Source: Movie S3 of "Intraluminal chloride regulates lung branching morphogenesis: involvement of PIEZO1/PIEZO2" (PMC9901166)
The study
The authors remove lungs from Sprague-Dawley rat embryos at embryonic day 13.5 and culture them whole on a porous membrane for four days. They inject solutions into the lumen through a pulled glass capillary at day 0 and day 2, to change the fluid inside, and study how the airways branch.

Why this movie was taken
It is part of setting up the explant and injection method. It shows one explant at day 4 of culture, in a single colour view. Injected solutions were marked with trypan blue, so blue in the tissue is probably this dye; the paper does not say so for this movie. The solution this explant received is not stated. The red-orange spots are not explained. No scale bar, clock or frame interval is given, and playback speed relative to real time is unknown. Many of the 834 frames are repeats (about 175 are distinct).

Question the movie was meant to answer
What, if anything, can be seen happening in the lumen of the explant at day 4 of culture?

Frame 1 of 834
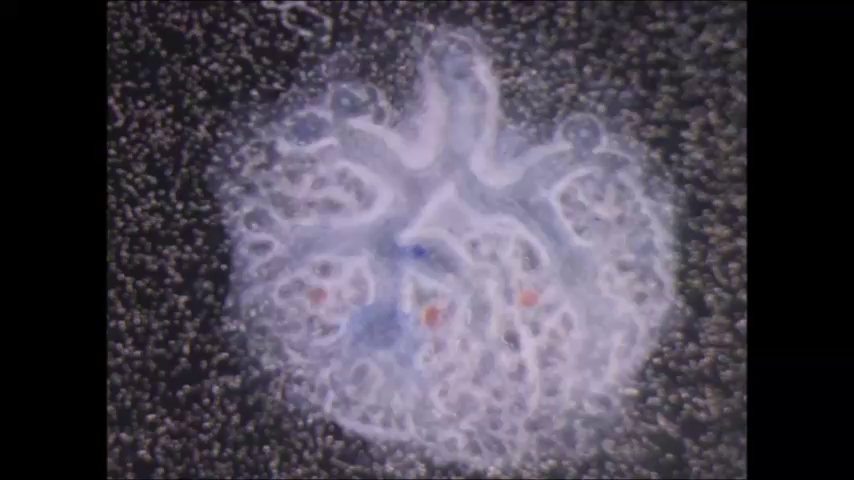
This is a whole embryonic rat lung: branching epithelial tubes filled with fluid and set in mesenchyme. In fetal lungs generally, the epithelium drives chloride into the lumen and water follows, distending the airways; FGF10 from the mesenchyme draws the tips outward, and smooth muscle around the tubes contracts in spontaneous waves that push fluid along them. The injections change that luminal fluid, and the movie can show whether anything moves inside.

After four days, the explant has kept its architecture and branched extensively. The tracheal stump leads into two main bronchi, whose pale walls border wide, continuous lumens, and small rounded buds crowd the lobes out to the periphery. This broad, flat form is typical of lungs cultured on a membrane.

The blue material, probably trypan blue from an injection, sits as a compact clump at a central airway junction and as a diffuse pool in a more distal region of the same lung side. Some dye therefore seems to have stayed in the lumen, although staining of dead cells or leakage into the mesenchyme could contribute to the pool. The red-orange spots may be trapped blood cells, but that is a guess. One frame cannot show flow or contraction; the compact clump is a natural tracer to follow.

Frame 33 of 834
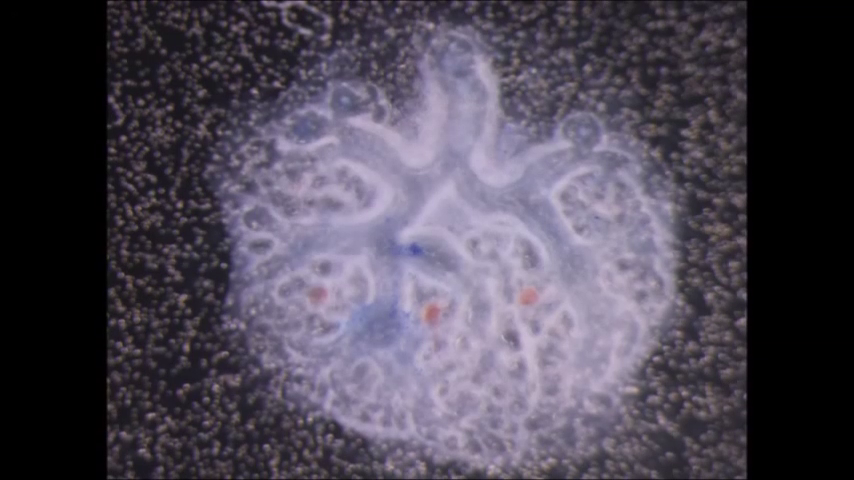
The luminal fluid at the central junction has probably begun to move slightly. The compact dye clump, at the mouth of the branch running medially from this junction, holds its place at first. It then creeps a short way toward the junction, its leading side drawn into a wisp with a few specks ahead. Neighbouring airway walls and the red-orange spots do not share this shift, so it is not simply the explant drifting.

A small pressure difference between connected tubes could move the clump, perhaps from a smooth-muscle contraction squeezing the medial branch. No narrowing is clear there, so slow settling or convection remains possible, and the displacement is small enough to need confirmation.

The distal pool stays in place, which fits dye held in a dilated end or bound to tissue. Its fine specks are clearer mainly because the image sharpens, so they are not evidence of new dye. The tracheal stump and buds keep their form.

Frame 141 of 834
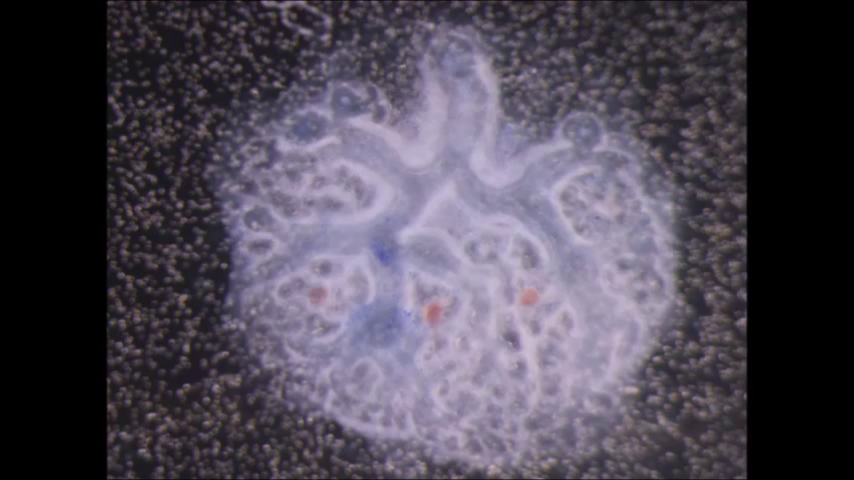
The medial branch is contracting and emptying into the central junction, confirming the small shift suspected earlier. Its walls draw together first in the outer part of the branch and only later near its mouth, so the narrowing travels toward the junction. By the end the outer part is about a fifth narrower, wall to wall, while the mouth has only begun to close. The dye clump leaves that mouth and enters the junction, then slows at the head of the airway leading to the distal pool, looser and broader.

The clump sets off slightly before the narrowing shows, so the squeeze probably starts farther out. Smooth muscle is the likely motor, since spontaneous airway peristalsis is known in fetal lungs (PMC4493131), though nothing here labels muscle.

The distal airway does not narrow and even widens by 2-3% in its farther part, and fine specks at its pool drift distally, so it probably receives some of the expelled fluid. The pool itself keeps its place, and the clump has not joined it.

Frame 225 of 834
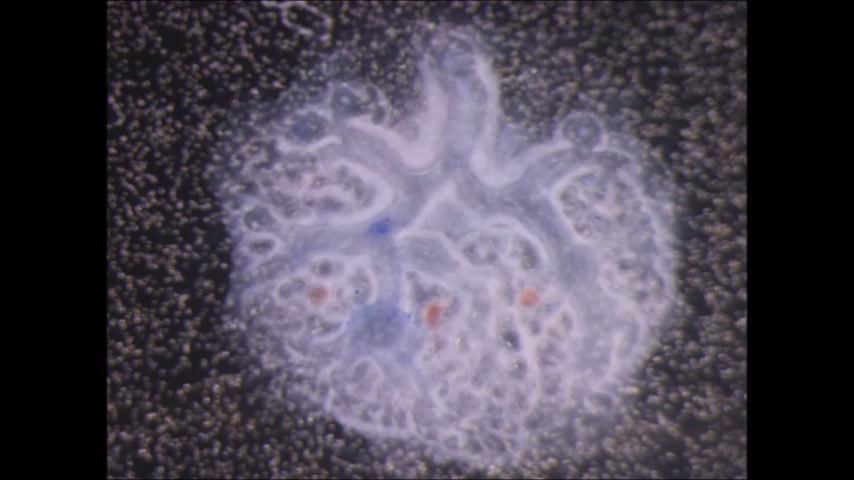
The distal airway now contracts in turn and drives luminal fluid back proximally. It narrows by about 14% wall to wall, first beside the junction and slightly later toward the pool, so the constriction travels distally. The dye clump turns round as this narrowing begins: it crosses the junction to the mouth of the lateral branch, slows, and bends toward the main bronchus. Specks at the distal pool also drift distally at first and then turn back proximally.

Fluid moving against the direction of the wave is what models predict for a partial constriction running toward closed airway tips (PMC4493131). The medial branch stays narrow meanwhile, so the clump has no easy way back into it. The ordered wall movement and the reversal argue against passive settling; smooth muscle is the probable cause, though it is not labelled.

The clump also gathers from a loose smear into a compact body, perhaps because it is mucus-like or cellular. From about frame 200 a dark speck appears in a small bud beside the distal airway, so some fluid is probably also pushed sideways into buds.

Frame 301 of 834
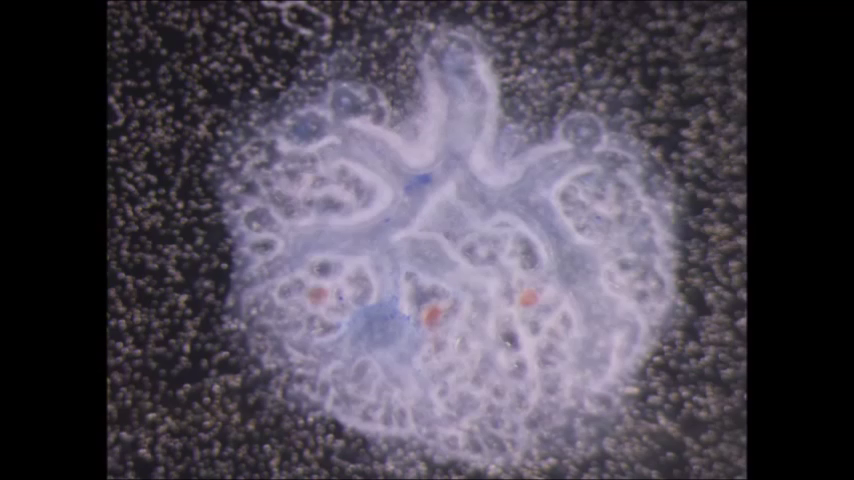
Luminal fluid has now carried the dye clump out of the junction and up the main bronchus, nearly to the tracheal bifurcation, while the airways behind it stay squeezed. The distal airway tightens further, to about 20% below its starting width, and the outer medial branch to about 30% below. The clump starts slowly, stretching along the bronchus, then speeds up and finally stalls just below the carina, lying crosswise. A few specks trail behind, and the main bronchial walls hold position. The lumen is therefore continuous and fluid-filled over this whole stretch.

A surge followed by a stall fits fluid displaced by this constriction, probably of smooth muscle, with the stall coming as the narrowing nears completion. The dark speck in the bud beside the distal airway moves outward into the lateral bud cluster at the same time, by about half that airway's width, so fluid is probably pushed toward tips as well as toward the trachea.

The opposite lung is joining in. Its bronchus starts to narrow late in this interval, and its lower airway has swelled to about 7% above its starting width, perhaps with fluid displaced ahead of the narrowing.

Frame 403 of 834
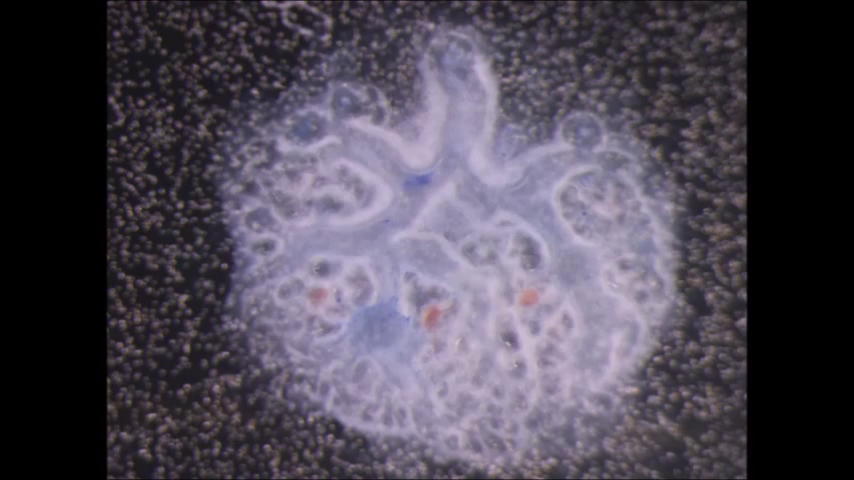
A constriction now passes down the opposite lung while luminal flow near the carina almost stalls. The upper bronchus of that lung narrows to about 14% below its starting width, with one wall bulging into the lumen. Farther down, the airway is still swollen early in the interval, standing out as a rounder, better-defined pool, and then begins to narrow too. This order fits a wave running distally with fluid pushed ahead of it, probably by smooth-muscle contraction. A fine curved line also develops along the bronchial wall below the carina.

A dark speck among that lung's lateral buds, a different one from the speck in the dyed lung, holds still at first and then slides steadily inward toward the bronchus. Its depth is uncertain, so it may be carried by fluid or by the moving wall.

In the dyed lung, the distal airway and medial branch are about at their narrowest. The clump stays lodged across the upper main bronchus, creeping toward the carina until past the middle of the interval and then slipping back slightly beyond where it began. Fluid pushed across from the opposite lung could explain this slip. The original dye pool stays in place.

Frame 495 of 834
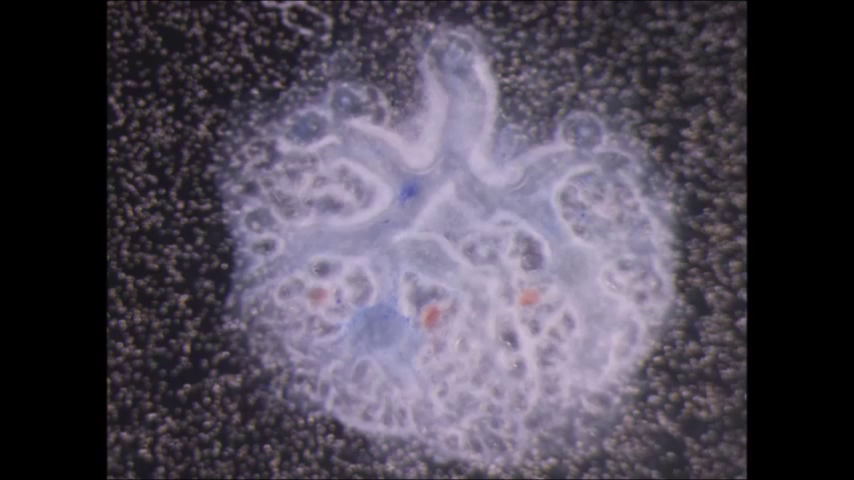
Luminal fluid in the dyed lung has begun to flow back from the carina: the clump slips a short way distally down the main bronchus and draws in from a crosswise bar to a rounded body with a faint halo. Most of the reshaping and the quickest part of the move come early; a slow creep follows.

The opposite lung probably supplies much of this first push. Its upper bronchus stays narrow and the constriction reaches its lower airway, which shrinks from about its starting width to some 13% below it while the rounded pool there grows paler. In the dyed lung, the distal airway is still close to its narrowest, so its refilling cannot yet account for much of the flow. The outer medial branch has just begun to widen, however, and may be taking in some fluid.

Specks at the proximal edge of the distal pool creep slowly toward the junction, opposite to the clump, so fluid does not move as one column through the dyed lung. The speck among the opposite lung's lateral buds barely moves. The main body of the distal pool stays in place.

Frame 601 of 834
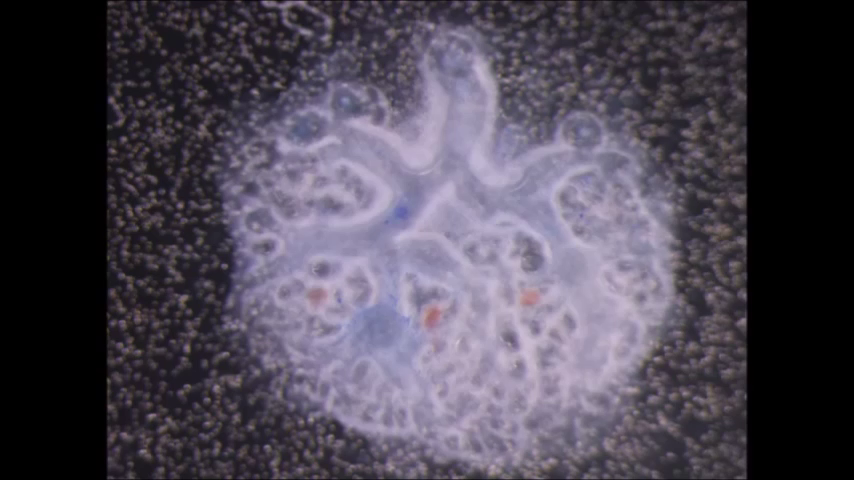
The dyed lung's contracted airways are reopening, and luminal fluid keeps returning. The medial branch and the distal airway both widen slightly, by a few per cent of their starting width. The clump travels back down the main bronchus toward the central junction, first at a slow creep, then faster toward the end. It stays compact, so it is probably a cohesive plug carried along rather than dye dissolving into the fluid. A small dark speck beside the bronchial wall hardly moves as the clump draws level, so it may be stuck to the epithelium or sitting in slower fluid.

Material in the distal airway moves the other way: fine dyed specks leave the edge of the distal pool and run proximally up the airway, by more than half its width. Two streams therefore converge on the junction. The widening medial branch is a likely outlet, perhaps with the lateral branch, while something beyond the pool still pushes fluid out.

A slow return after a quicker outflow fits elastic refilling once contraction eases, as modelled for embryonic lungs (PMC4493131). The opposite lung stays narrowed and nearly still. The main body of the distal pool stays in place, and the clump has not reached it.

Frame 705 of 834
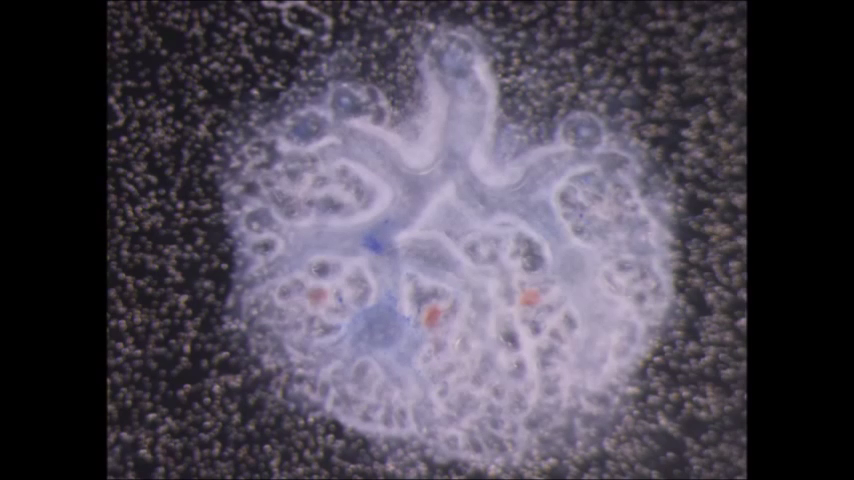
The dyed lung completes most of its return stroke in this interval: luminal fluid carries the clump out of the main bronchus and back into the central junction. The clump moves quickly at first, then only creeps distally beside the mouth of the lateral branch. It also loosens, leaving a wisp on its bronchial side.

The distal airway now draws fluid in. The dyed specks that had run up it turn round just as the clump speeds up and are swept back to the edge of the pool, while the airway and the medial branch each widen by a few per cent. Clump and specks now share one direction, which fits these airways relaxing and refilling after contraction. The later slowing fits a fading pressure difference and fluid spreading into a wider junction with several outlets.

The small speck by the bronchial wall stays put as the clump passes it, supporting the idea that it is stuck to the epithelium or lies outside the moving stream. The clump has not re-entered the medial branch or joined the distal pool. The opposite lung stays narrowed and shows no clear movement.

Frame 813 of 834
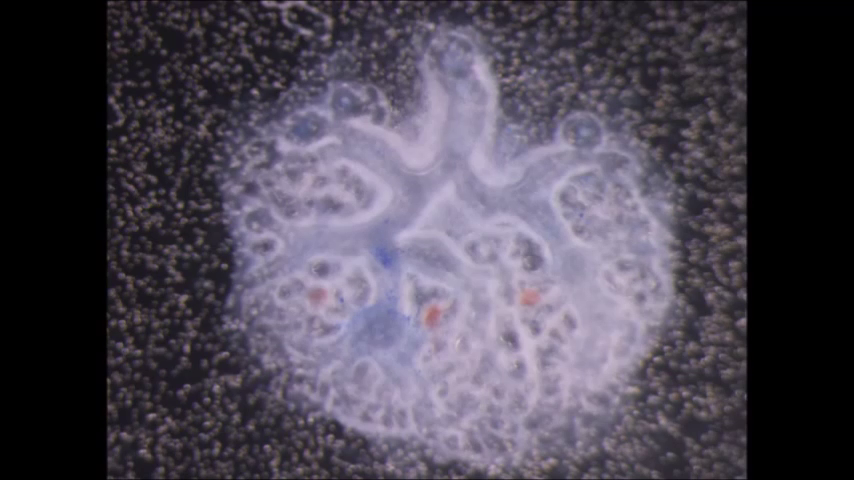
Luminal fluid in the dyed lung is still flowing distally, but the return stroke is running down. The clump crosses the central junction at a slow creep that eases further toward the end, moving away from the lateral branch to the head of the distal airway, close to the medial branch mouth. It has therefore come back to about where it lingered before its trip to the carina. The wide lumen evidently carries fluid out and back along much the same route, as debris in cultured lungs is known to do over a peristaltic cycle (PMC4493131).

The slow creep goes with a last, slight reopening. The medial branch and distal airway widen a little more but remain some 5-15% narrower than at the start, so refilling is nearly, not fully, complete. This fits stored elastic tension running out after smooth-muscle relaxation, with no muscle signal to prove it.

Fine dyed specks lie between the clump and the distal pool, but the two have not merged. The clump has not re-entered the medial branch, and with one excursion seen, a repeating rhythm is unproven. The opposite lung widens only barely.

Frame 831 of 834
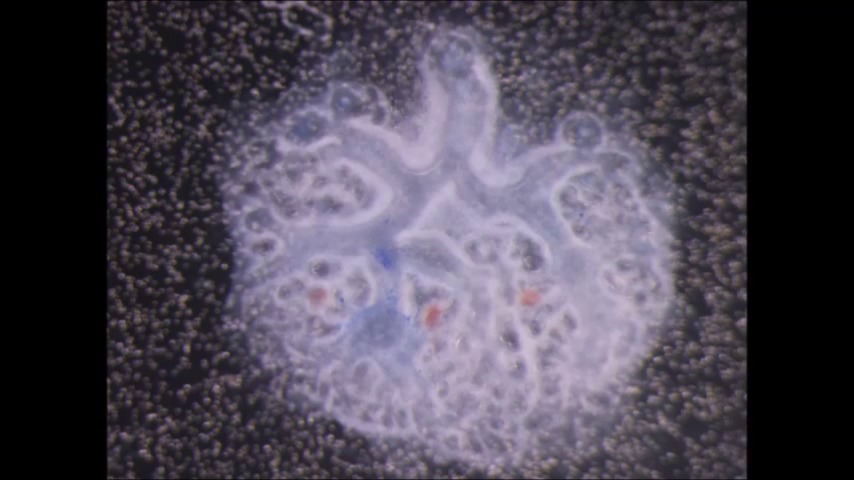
Luminal fluid in the dyed lung is close to rest but probably still creeping. The clump stays at the head of the distal airway, near the medial branch mouth, and shifts distally by only about 4% of that airway's width, at roughly the same slow rate as just before. The distal pool, the fine specks between it and the clump, and the airway walls hold still. The airways have not quite regained their starting width: the outer medial branch and the opposite lung remain over 10% narrower and the distal airway under 10% narrower, so a little refilling may remain.

Over the whole movie, the lumen carried material up to the carina and back as its own walls closed and reopened. Narrowing spread from the medial branch to the distal airway and later passed down the opposite lung. That fits airway peristalsis, known from other cultured fetal lungs, with smooth muscle as the probable motor. No second excursion begins here, so its rhythm stays unknown. The clump's failure to disperse or join the distal pool suggests cohesive material rather than free dye.

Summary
This fetal rat lung is a branching set of fluid-filled epithelial tubes in mesenchyme. In such lungs generally, secretion distends the lumen and airway smooth muscle contracts spontaneously, moving the fluid. Here a compact clump, probably trypan blue-stained material, traces that movement; times are frame numbers because no clock is given.

The medial branch narrows first, from its outer part toward its mouth (about 60-200), and the clump leaves it for the junction (by 141). The distal airway then narrows from the junction outward (from about 165), and the clump turns, travels up the main bronchus and stalls below the carina (301-403). A constriction passes down the opposite lung (about 300-500) as the clump starts back. The medial branch and distal airway reopen slowly (from about 430), and the clump returns to the junction by 705 and nearly stops at the head of the distal airway (813-831).

Wall-to-wall width falls by about 30% in the outer medial branch, 20-25% in the distal airway and 15-20% in the opposite lung, and recovers only partly by the end.

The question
The movie shows that luminal contents move at day 4 and that the airway walls move with them. Fluid carries the dyed clump from the medial branch mouth to the carina (frames 1, 225, 301) and back to the head of the distal airway (495, 601, 705, 831). The membrane, trachea and spots barely move, so this is not explant drift. The ordered narrowing and reopening, in step with the reversals, argue for airway peristalsis rather than settling or convection. The constriction is partial, and fluid in the distal airway first runs against the wave and then returns more slowly, as modelled for embryonic lungs with closed tips (PMC4493131).

Smooth muscle is the probable motor, but nothing labels it. Only one excursion occurs, and speed and frequency cannot be measured without scale and timing. The movie also cannot show any effect on branching.

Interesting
1. The clump keeps its identity throughout, stretching and regathering. It may be cohesive mucus, cell debris or precipitated dye; I am fairly sure it is not free solution. Collecting it for histology, or injecting dispersed beads, would test this.

2. The distal pool keeps its place, but specks at its edge do not. They drift distally as the medial branch empties, return as the distal airway narrows, run up that airway while the clump descends (about 430-605), then are swept back. Fluid therefore converged on the junction for a time, perhaps filling the medial branch. The pool may be stagnant fluid in a dilated end or dye bound to tissue. Beads would map the flow; sections with epithelial and cell-death markers would separate the two.

3. The dyed lung contracts before the opposite one, and the clump first slips back while the dyed lung is still narrow and the opposite lung is contracting (361-430). The two lungs may exchange fluid through the carina, especially if the tracheal stump has sealed, as excised tracheas can in vitro (PMC4493131). I am confident of the order, less so of the exchange. One wave cannot show whether a single pacemaker leads. Beads in both lungs with timed imaging of wall calibre would test coupling, and nifedipine, which prevents airway peristalsis in mouse lung rudiments (PMC3840017), would test the muscular origin.

